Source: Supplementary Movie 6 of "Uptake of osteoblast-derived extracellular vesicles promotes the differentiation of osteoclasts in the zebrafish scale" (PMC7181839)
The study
The authors cut scales (thin, membranous bones in the skin) of adult transgenic zebrafish with fine scissors and image them to study how osteoclasts (bone-resorbing cells of blood origin) and osteoblasts (bone-forming cells) communicate during fracture healing.

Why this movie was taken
It is a close-up live-imaging view of a fractured scale in a trap:GFP; osterix:mCherry double-transgenic fish, starting from 1 day post-fracture. Green is membrane-targeted GFP (GFP-CAAX) driven by the osteoclast trap enhancer; red is Lifeact-mCherry, an actin label, driven by the osteoblast osterix enhancer. The arrow marks one trap:GFP+ cell to follow; arrowheads mark mCherry+ particles. Single merged two-channel panel, confocal microscopy. Scale time-lapses in the paper were taken every 3 or 5 min; which interval applies here is not stated. No clock or scale bar is visible in the supplied first and last frames, and many file frames are repeats.

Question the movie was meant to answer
How does an individual trap:GFP+ cell move and change shape over time, and what contact, if any, does it have with nearby mCherry+ material and other GFP+ cells?

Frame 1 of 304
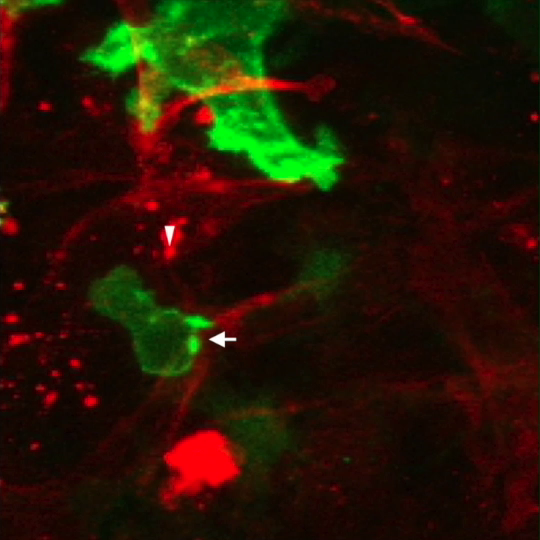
A cut zebrafish scale, about a day after fracture, must clear damaged bone and rebuild it. Osteoblasts lay down matrix. Osteoclasts come from the blood's myeloid lineage, arrive as mononuclear precursors, and in other systems mature and fuse under osteoblast signals such as RANKL, then resorb bone with acid and enzymes including TRAP. Here, membrane GFP outlines cells with an active trap enhancer, and Lifeact-mCherry labels actin in osterix-expressing osteoblasts and in any debris or vesicles they shed. The movie asks whether a trap:GFP+ cell touches or takes up that osteoblast material, and whether it meets other GFP+ cells.

The followed cell is compact and two-lobed, or possibly two rounded cells pressed together. Its GFP is weak apart from two bright membrane patches on the side facing an osteoblast process, probably small ruffles or protrusions. Nearby, a much larger, brighter trap:GFP+ cell or group spreads a broad, ragged edge among osteoblast fibres, suggesting a more mature osteoclast, though no nuclei are labelled to show fusion. Osteoblasts stretch into long actin-rich processes, while mCherry+ particles and one large bright mass lie scattered between them, probably fragments of damaged osteoblasts or released vesicles. The marked particle still lies clear of the followed cell, so no uptake is visible yet.

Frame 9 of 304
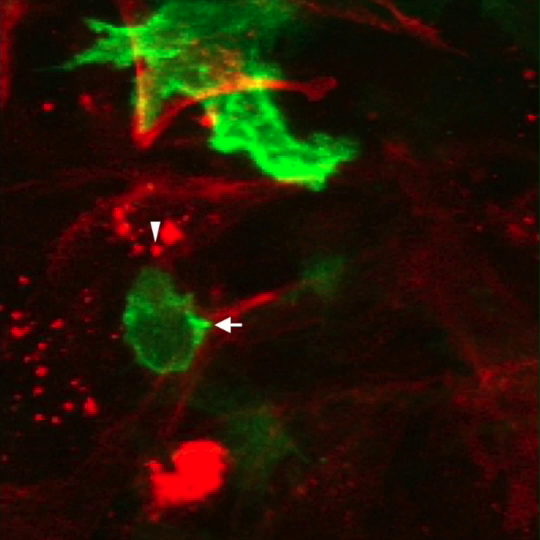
The followed trap:GFP+ cell is remodelling its shape while staying anchored beside the osteoblast process. Its outlying lobe has drawn in and swung toward the marked particle, turning the two-lobed outline into a compact oval. The two bright membrane patches have given way to one pointed protrusion, still against the osteoblast process, so the cell probably keeps an adhesion there while actomyosin pulls in the rest. This favours a single flexible cell over two, although overlap or fusion of two cells cannot be excluded without a nuclear label.

The marked mCherry+ particle now lies just beyond the cell's near end but remains outside it, so uptake is still not shown. Neighbouring particles have rearranged individually, and the large mCherry+ mass has become notched, so this material is mobile; some particles may be riding inside unlabelled phagocytes.

The large trap:GFP+ cell or group has replaced a blunt lobe with thin, spiky extensions, as expected of an actively probing edge.

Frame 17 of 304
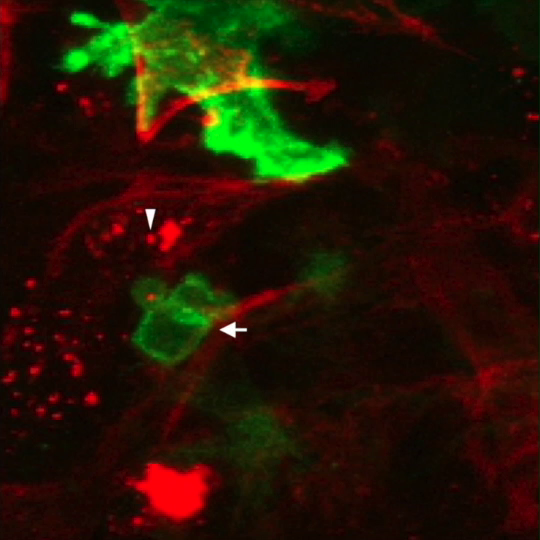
The followed trap:GFP+ cell is pushing out rounded lobes toward the mCherry+ debris, and one now overlaps a small mCherry+ particle. This is the first hint of uptake, but a merged view cannot show whether the particle is inside the lobe or lies above or below it. The arrowhead's particle remains outside. The lobes could be phagocytic protrusions, or blebs where pressure lifts membrane off the cortex.

The cell still holds the osteoblast process. A bright membrane band there now separates the lobes from a squarish, dark-centred body, perhaps a membrane fold or large vacuole, or a border between two cells, so my preference for a single cell weakens.

The large trap:GFP+ cell or group has swapped its spikes for blunt, bulbous tips, consistent with partial retraction, while another lobe's edge stays along osteoblast fibres. The large mCherry+ mass has become star-shaped; such rapid remodelling suggests it may be a living cell or cargo within one, rather than inert debris.

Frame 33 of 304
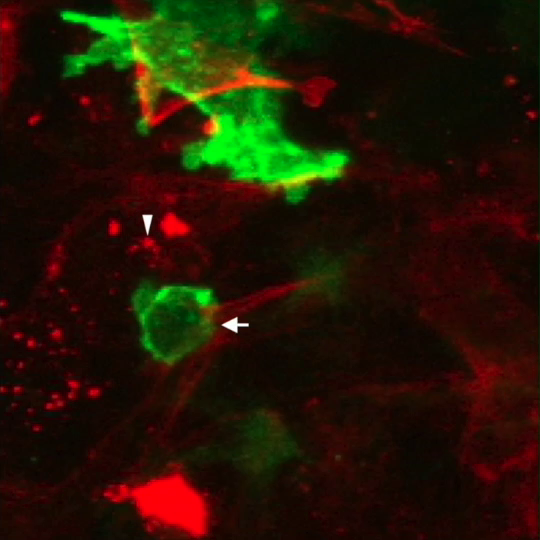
The followed trap:GFP+ cell has pulled in most of its lobes without releasing the osteoblast process. It rounded into a compact body with one small side lobe, and membrane-GFP patches brightened beside the contact before one faded, so membrane there is probably ruffling or folding. Such quick retraction fits transient probing or blebbing better than steady migration. The former band now forms part of one continuous rim, making a single cell more likely again, and the dark centre may simply be cytoplasm and nucleus inside the labelled membrane.

The mCherry+ particle over the lobe dimmed and is no longer distinguishable. It may have left the focal plane, slipped away or been broken down after uptake, so engulfment remains unproven. The arrowhead's particle still lies outside, within a rearranged cluster.

The large trap:GFP+ cell or group pushed rounded buds past the osteoblast fibres, probably blebs or exploratory lobes, while an extension at its far side sharpened into a spike. It has not touched the followed cell.

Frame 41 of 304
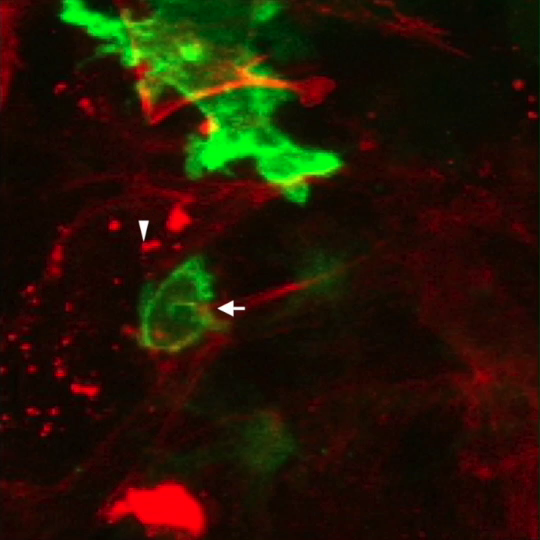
The followed trap:GFP+ cell has switched from rounding up to extending again, reaching toward the mCherry+ debris while still held at the osteoblast process. Its body has stretched into a pointed oval with a scalloped margin on the osteoblast-facing side, where the bright membrane patch has dispersed. The patch probably spread into ruffles, as when actin polymerization takes over from contraction. A thin membrane line now runs inward from the contact, perhaps a fold around the process tip, and a short foot lies along the osteoblast fibres.

A faint mCherry+ spot lies within the cell's outline at the end opposite the new tip, so cargo is possible, but it could equally sit above or below. The arrowhead's particles have gathered into a short rod, still outside the cell, so the debris is being moved without visible help from it.

The large trap:GFP+ cell or group opened a gap in its sheet and blunted its far spike, but kept its bud past the fibres. The two GFP+ bodies remain apart.

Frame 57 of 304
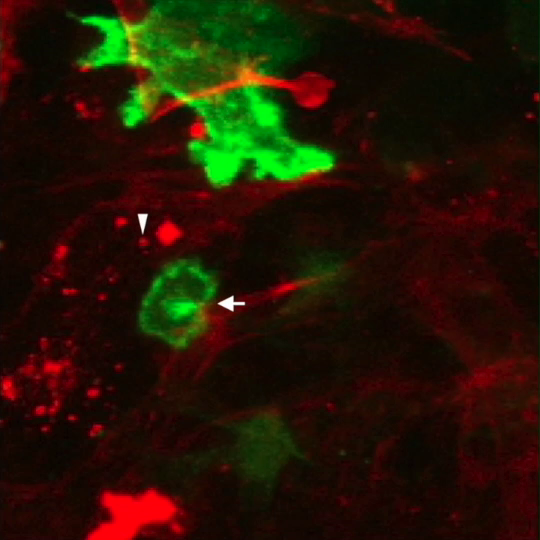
The followed trap:GFP+ cell has abandoned its reach toward the debris and rounded up again, with the pointed tip and short foot withdrawn and the rim scalloped all round. This repeats the earlier extend-and-retract cycle, but with a net gain: the rounded body now lies about a quarter of a cell width nearer the debris than at the start, so the cell is creeping beside the osteoblast process while it probes. Where a thin membrane line had run inward, a bright GFP patch now sits inside the outline and ends near the contact. It may be gathered endosomes or a macropinosome, or a ruffle on the upper surface. The faint mCherry+ spot is no longer distinguishable, so cargo remains unproven.

The arrowhead's rod has given way to small dots outside the cell, while farther debris has collected into a cluster, perhaps within an unlabelled phagocyte. The large mCherry+ mass has now moved about its own width in one steady direction, which favours a crawling cell over inert debris, though it could be carried.

The large trap:GFP+ cell or group withdrew its bud to the osteoblast fibres, forked its far extension and pushed out a rounded lobe beside the osteoblast process. An mCherry+ particle that overlapped its edge now lies mostly clear, arguing against stable uptake there.

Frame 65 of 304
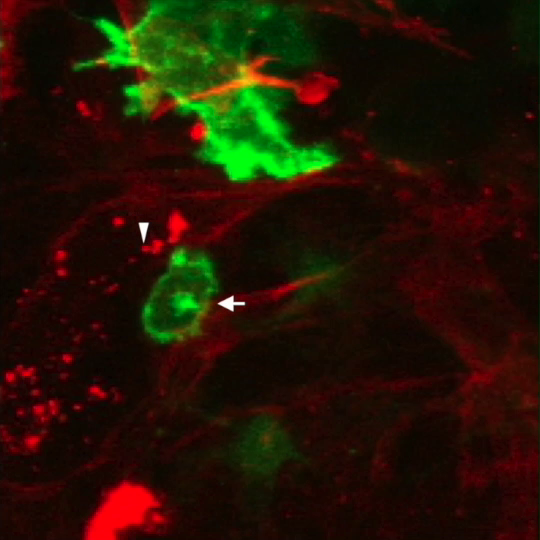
The followed trap:GFP+ cell is reaching toward the osteoblast debris again, this time coming almost into contact. From the end facing the debris it has raised a small lobe with a bright membrane knot, while its opposite rim has smoothed and the cell still holds the osteoblast process. The neighbouring mCherry+ particle has stretched a tail to the edge of this lobe, and the arrowhead's dots have gathered into a brighter chain just beyond it. The lobe could be an early phagocytic protrusion or another transient bleb; no mCherry+ material is clearly inside. The bright internal GFP patch persists, slightly more compact, which favours an endosomal cluster or lasting membrane fold over a passing ruffle.

The large trap:GFP+ cell or group has split its far fork into thin spikes and drawn back a lobe, leaving the mCherry+ particle at its margin. A nearby osteoblast process has extended an actin-rich branch across it, so both cell types are remodelling where they overlap.

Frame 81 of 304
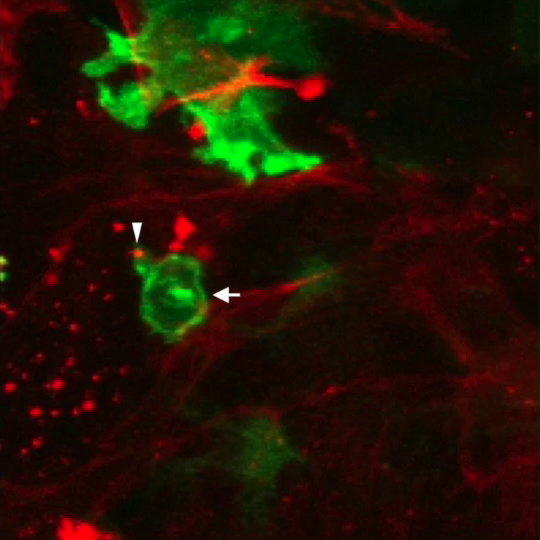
The followed trap:GFP+ cell has now caught the marked osteoblast particle, the clearest contact so far. After its earlier lobe flattened, it sent a narrow, beaded arm from the shoulder nearest the debris. GFP+ membrane now reaches and partly surrounds the arrowhead's mCherry+ particle, which had been separate until late in this interval. A thin, targeted arm with membrane around its tip fits an actin-driven phagocytic protrusion better than a bleb. The particle may be captured or only tethered, since complete enclosure and movement into the body are not visible.

The cell body has rounded up beside the osteoblast process, and its internal GFP patch persists, again favouring a lasting endosomal cluster or fold. Other mCherry+ particles touch its debris-facing rim without clear uptake.

The large trap:GFP+ cell or group swelled a small side extension into a broad lobe and opened a notch in its leading sheet. The mCherry+ particle remains at its margin, so contact alone does not ensure engulfment.

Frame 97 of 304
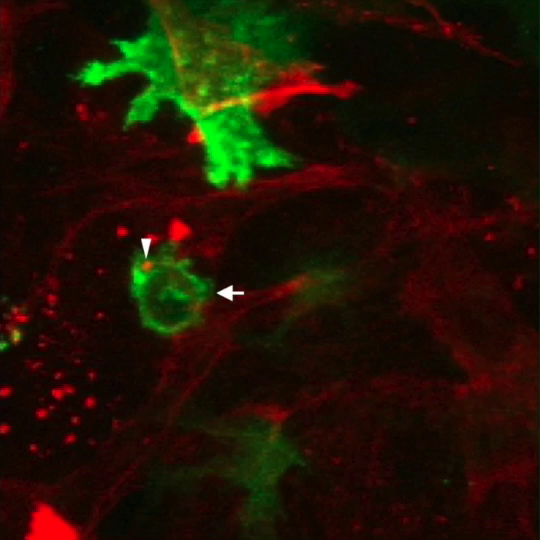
The followed trap:GFP+ cell is drawing its catch inward, the best evidence so far for phagocytosis of osteoblast material. The narrow arm broadened into a shoulder holding two marked mCherry+ particles, one nearer the body than the other. One marked particle now lies within the cell's outline, beside a bright membrane patch. This sequence of reaching, surrounding and retracting fits actin-driven engulfment, though depth is unresolved. The second particle may have merged with the first, slipped away or left focus.

A bright membrane knot also formed on the rim facing the remaining debris, then gave way to ragged ruffles, so the cell is probably still probing for more. Its internal GFP patch has faded to thin lines, which weakens my lasting endosomal cluster and favours a membrane fold.

The large trap:GFP+ cell or group shortened its side extension and split its leading edge into blunt fingers. Its membrane briefly flanked the mCherry+ particle at its margin and now partly overlaps it, without clear uptake.

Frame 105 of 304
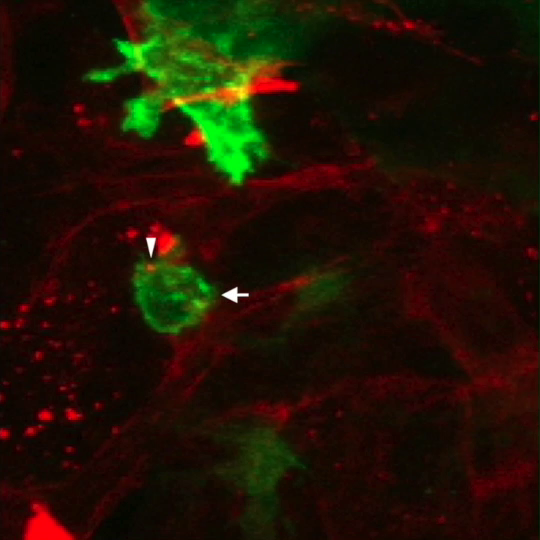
The followed trap:GFP+ cell has kept the marked osteoblast particle and is now reaching for a second, larger one. The particle stays within the cell's outline as the body rounds up beside the osteoblast process, so it is travelling with the cell, which supports uptake over chance overlap. Its peak signal has dropped by about a quarter without the spot shrinking; since mCherry tolerates acid well, a shift in depth is likelier than quenching in a phagosome. The bright membrane knot beside it has dispersed, as expected if the ruffle that caught it has been resorbed.

At the debris-facing rim, a GFP+ lobe now flanks the large mCherry+ particle, which sits closer to the body. This is probably a phagocytic cup forming, although enclosure is incomplete.

The large trap:GFP+ cell or group withdrew its side spike and narrowed its blunt fingers to a ragged tip, while the osteoblast process crossing it shortened. The mCherry+ particle still rests at its margin, and the two GFP+ bodies remain apart.

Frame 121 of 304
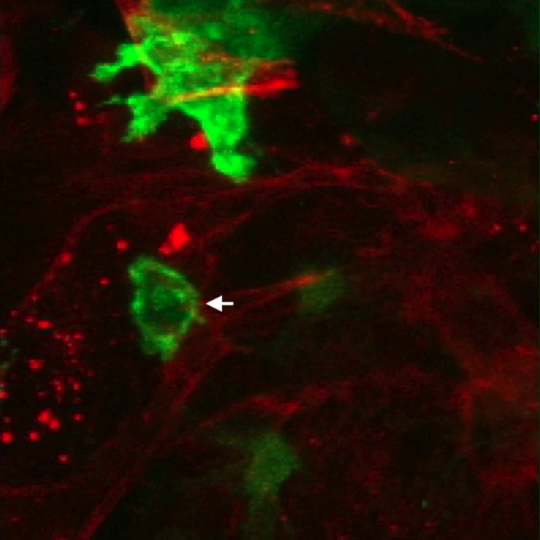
The followed trap:GFP+ cell has let go of the larger osteoblast particle and is turning its effort toward the osteoblast fibres. The lobe that flanked the particle was withdrawn first, then clear space opened between them, so the phagocytic cup I proposed either failed or was only a passing ruffle. The smaller marked particle vanished from the cell's interior in the same step as the lobe withdrew. At that moment a brighter mCherry+ particle lay just outside the rim near the same spot, and it has since joined the flank of the large one. It may be the same particle released, or a neighbour that was already outside; breakdown or a change of depth would also explain the loss. Completed uptake is unproven.

The internal GFP streak returned with a bright knot, then weakened to faint patches as the cell lengthened and pushed a ruffled foot along the fibres. That timing suggests a membrane fold that unfolds to supply surface for spreading.

The large trap:GFP+ cell or group rounded its side lobe, then drew it out into spikes, while its leading tip became a bulb on a narrow neck. It still has not engulfed the particle at its margin.

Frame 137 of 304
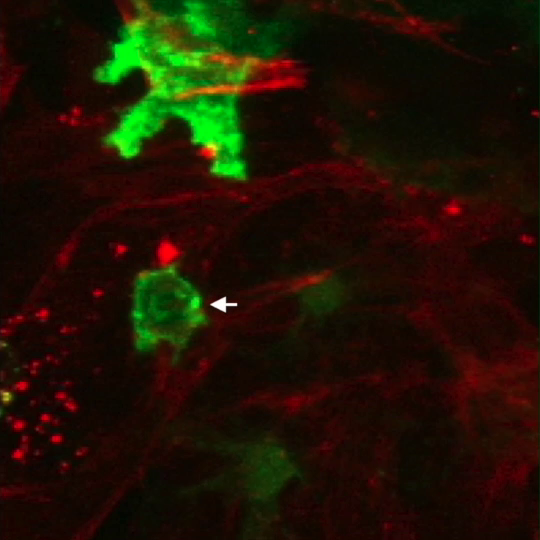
The followed trap:GFP+ cell has regained contact with the large osteoblast particle, so my earlier "let go" was only a pause. The cell first withdrew its foot from the fibres and rounded up. The particle had also moved closer and lay against the rim before the cell raised a short, pointed membrane tip to it. The contact therefore came partly from particle movement, and the tip may be a new phagocytic or tethering protrusion; there is no enclosure. Thin projections have returned along the osteoblast fibres, with bright membrane beside the process, so the cell is probing on both sides.

The large trap:GFP+ cell or group now holds its long-adjacent mCherry+ particle in a notch, with GFP+ membrane on either side and partial overlap. This is its best candidate for a phagocytic cup, although the particle still protrudes and depth is unresolved. Its spiky side lobe swelled, then narrowed into a fork-tipped arm, consistent with alternating spreading and contraction. The two GFP+ bodies remain apart.

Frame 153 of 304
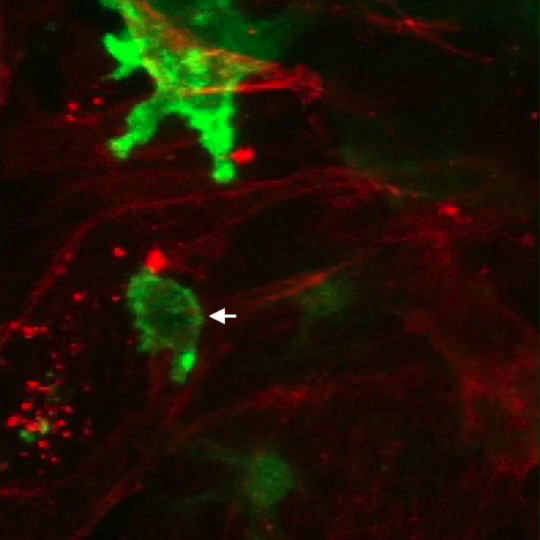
The followed trap:GFP+ cell is stretching between two attachments, the osteoblast fibres on one side and the large mCherry+ particle on the other. It first withdrew the pointed tip, leaving a smooth rim and a gap, while a foot grew along the fibres. The foot then lengthened to a bright membrane knob as the opposite end touched the particle again. Repeated contact without enclosure fits tethering or sampling better than committed phagocytosis. The internal membrane contours faded as the cell lengthened, again consistent with folds opening to supply surface.

The large trap:GFP+ cell or group did not keep its mCherry+ particle: its arm thinned to a bulb on a neck, and a similar particle now lies on the opposite side. If it is the same one, it passed over or under the arm, so the phagocytic cup I proposed there was probably overlap.

The neighbouring osteoblast process splayed its tip into an actin-rich tuft. Among the distant debris, small GFP+ patches moved inward with the mCherry+ dots, hinting at a weakly labelled phagocyte carrying them.

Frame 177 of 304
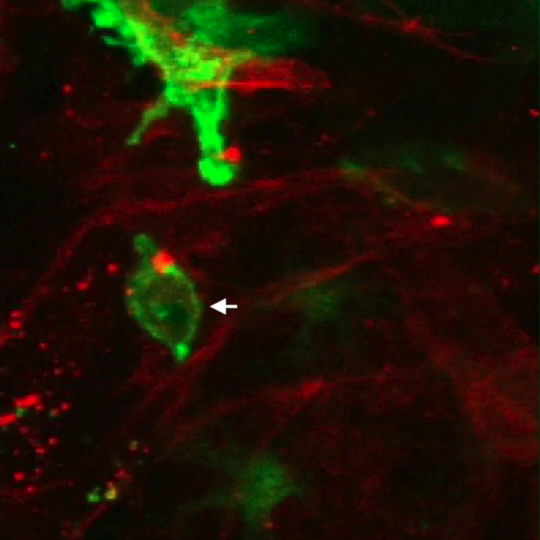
The followed trap:GFP+ cell has moved from touching the large osteoblast particle to wrapping membrane around it. It threw out a thin, rounded lobe that spread past the particle, which then lay within the GFP+ outline. The lobe collapsed to a spike and then a blunt finger, leaving the particle seated in the cell's shoulder against a bright membrane patch. Spreading, then retracting with the particle kept, fits an actin-driven phagocytic cup, so I now favour attempted engulfment over the simple sampling I proposed. Closure is unproven, since the particle still reaches the margin and depth is unresolved. A much smaller mCherry+ dot also came to rest on the rim away from the arrow and now overlaps the membrane there, so the cell is touching debris at two places. The foot on the osteoblast fibres shortened to a bright knob, perhaps as membrane and contractile effort shifted.

The large trap:GFP+ cell or group again notches its mCherry+ particle between arm and terminal bulb, without enclosing it, while its side arm thinned. The osteoblast process beside it fanned into an actin-rich sheet. Small GFP+ patches, some overlapping mCherry, left the distant debris, consistent with a carrier cell or mobile fragments.

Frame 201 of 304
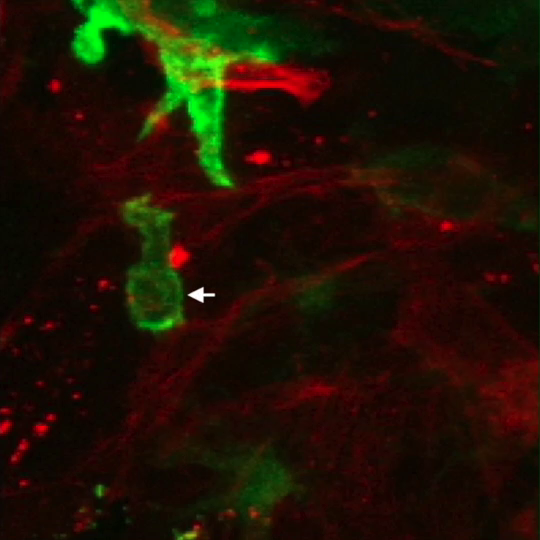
The followed trap:GFP+ cell has switched from handling debris to what looks like directed movement toward the large trap:GFP+ cell or group. Its finger first widened into an arm with the osteoblast particle within its base, then narrowed and lengthened until a forked tip spread at the osteoblast fibres between the two GFP+ bodies. Meanwhile it withdrew its rear foot, and the body rounded and shifted forward behind the arm, with bright membrane at the back. Actin-driven extension plus rear contraction would explain this; a chemical cue or guidance by the fibres is possible.

The particle moved little as the arm slid past and now lies outside the neck, so the engulfment I favoured at frame 177 was not completed.

The large GFP+ cell or group also lost its particle: its arm separated from it, sent out a brief side spike, then replaced the terminal bulb with a tapered tip at the same fibres. The gap between the GFP+ bodies has narrowed, but they are not touching, and no fusion is shown.

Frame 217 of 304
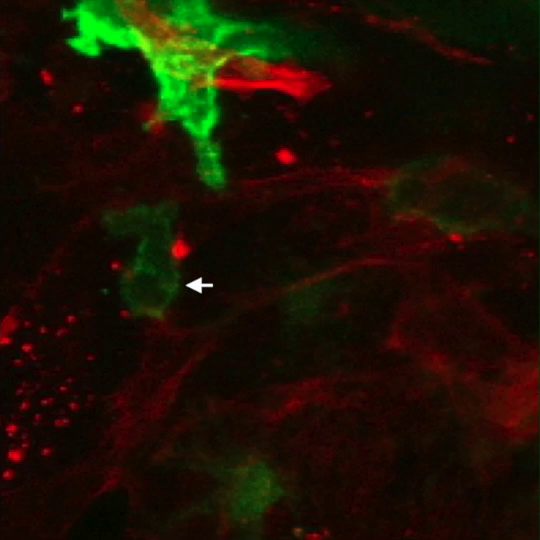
The followed trap:GFP+ cell has paused its forward reach and is spreading its front along the osteoblast fibres that separate it from the large trap:GFP+ cell or group. The forked tip flattened into a broad foot with one side arm, while the neck widened, the bright rear membrane dispersed and the rear edge crept forward. Cell contents and membrane are probably flowing into the front, though a focal shift may explain some of the GFP dimming. The fibres may guide the cell or act as a barrier.

The large mCherry+ particle briefly overlapped the neck, then sat beside it again, so the cell is still not taking it up. Tiny mCherry+ dots also appeared within or against the flank away from the arrow; these could be earlier cargo or debris lying over the cell.

The large GFP+ cell or group turned its tapered tip into a bulb, then a blunt finger, and pulled its side spike back to a stub. The gap between the fronts first halved, then partly reopened, although the dimmer membrane may exaggerate this. The large cell's tip held its place at the fibres, so its partner did most of the closing, and no contact or fusion is visible.

The distant mCherry+ material has broken from clumps into more scattered dots, and the GFP+ patches near it are gone, perhaps because a carrier cell moved on or left focus.

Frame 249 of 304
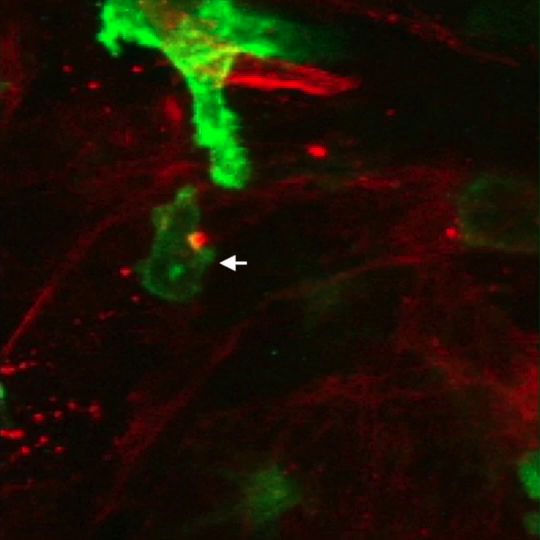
The followed trap:GFP+ cell resumed its approach to the large trap:GFP+ cell or group, almost touched it, then drew back slightly. Its broad foot reorganised into a lobe angled toward the neighbour, then fine points nearly reached the neighbour's tip, leaving a gap of roughly a seventh of the cell's width. As those points shrank to one blunt finger, the gap reopened to about a quarter of a width. Near-contact followed by partial withdrawal fits exploratory probing better than a committed approach. The large cell withdrew its side stub, thickened its arm into a rounded tip and sent out brief thin spikes on both sides, but its front stayed at the fibres, so the followed cell supplied most of the movement. No fusion is visible.

The followed cell's body flowed into its neck around a nearly stationary osteoblast particle. A bright GFP+ membrane patch now lines and overlaps the particle's inner side, so a new phagocytic cup is possible, though overlap in depth would look similar. A bright internal GFP spot appeared and persisted, probably gathered endosomes or a macropinosome, or a membrane fold. A rear lobe came and went, consistent with blebbing.

Other bright GFP+ cells have entered at one margin, and may be further recruits to the fracture.

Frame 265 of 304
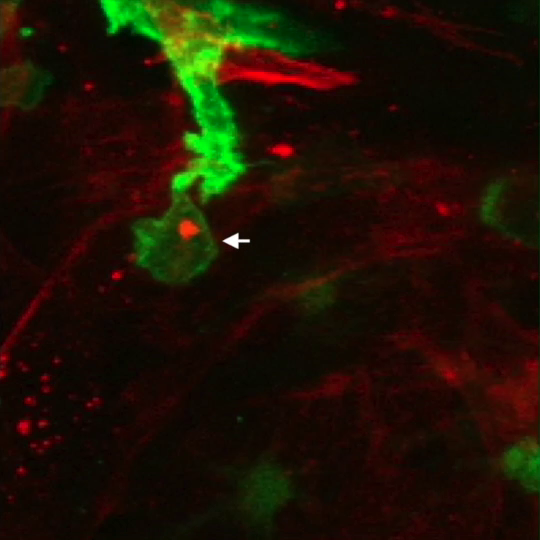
The followed trap:GFP+ cell and the large trap:GFP+ cell or group have now made contact, each having sent out a protrusion. The followed cell first gathered its ragged front into a teardrop with a narrow tip, while the large cell fringed its near side until almost no gap remained. The large cell then extended a bright, hooked finger that meets this tip. Such mutual reaching fits recognition or adhesion before fusion, as in other osteoclast systems, where filopodia-like protrusions often link partners first (PMC7554939). However, GFP stays sharply brighter on the large cell's side; membrane GFP should spread across a fused membrane, so fusion is not shown, and the finger could simply overlie the tip.

The large osteoblast particle, nearly stationary until now, shifted from the followed cell's margin to well inside its outline, with GFP+ rim on all sides. This is the strongest evidence yet for completed engulfment, though overlap in depth remains possible. The internal GFP spot vanished as the cell tapered, weakening my stable endosomal-cluster reading. Ruffles now stand on the flank away from the arrow, so the cell is still reshaping while in contact.

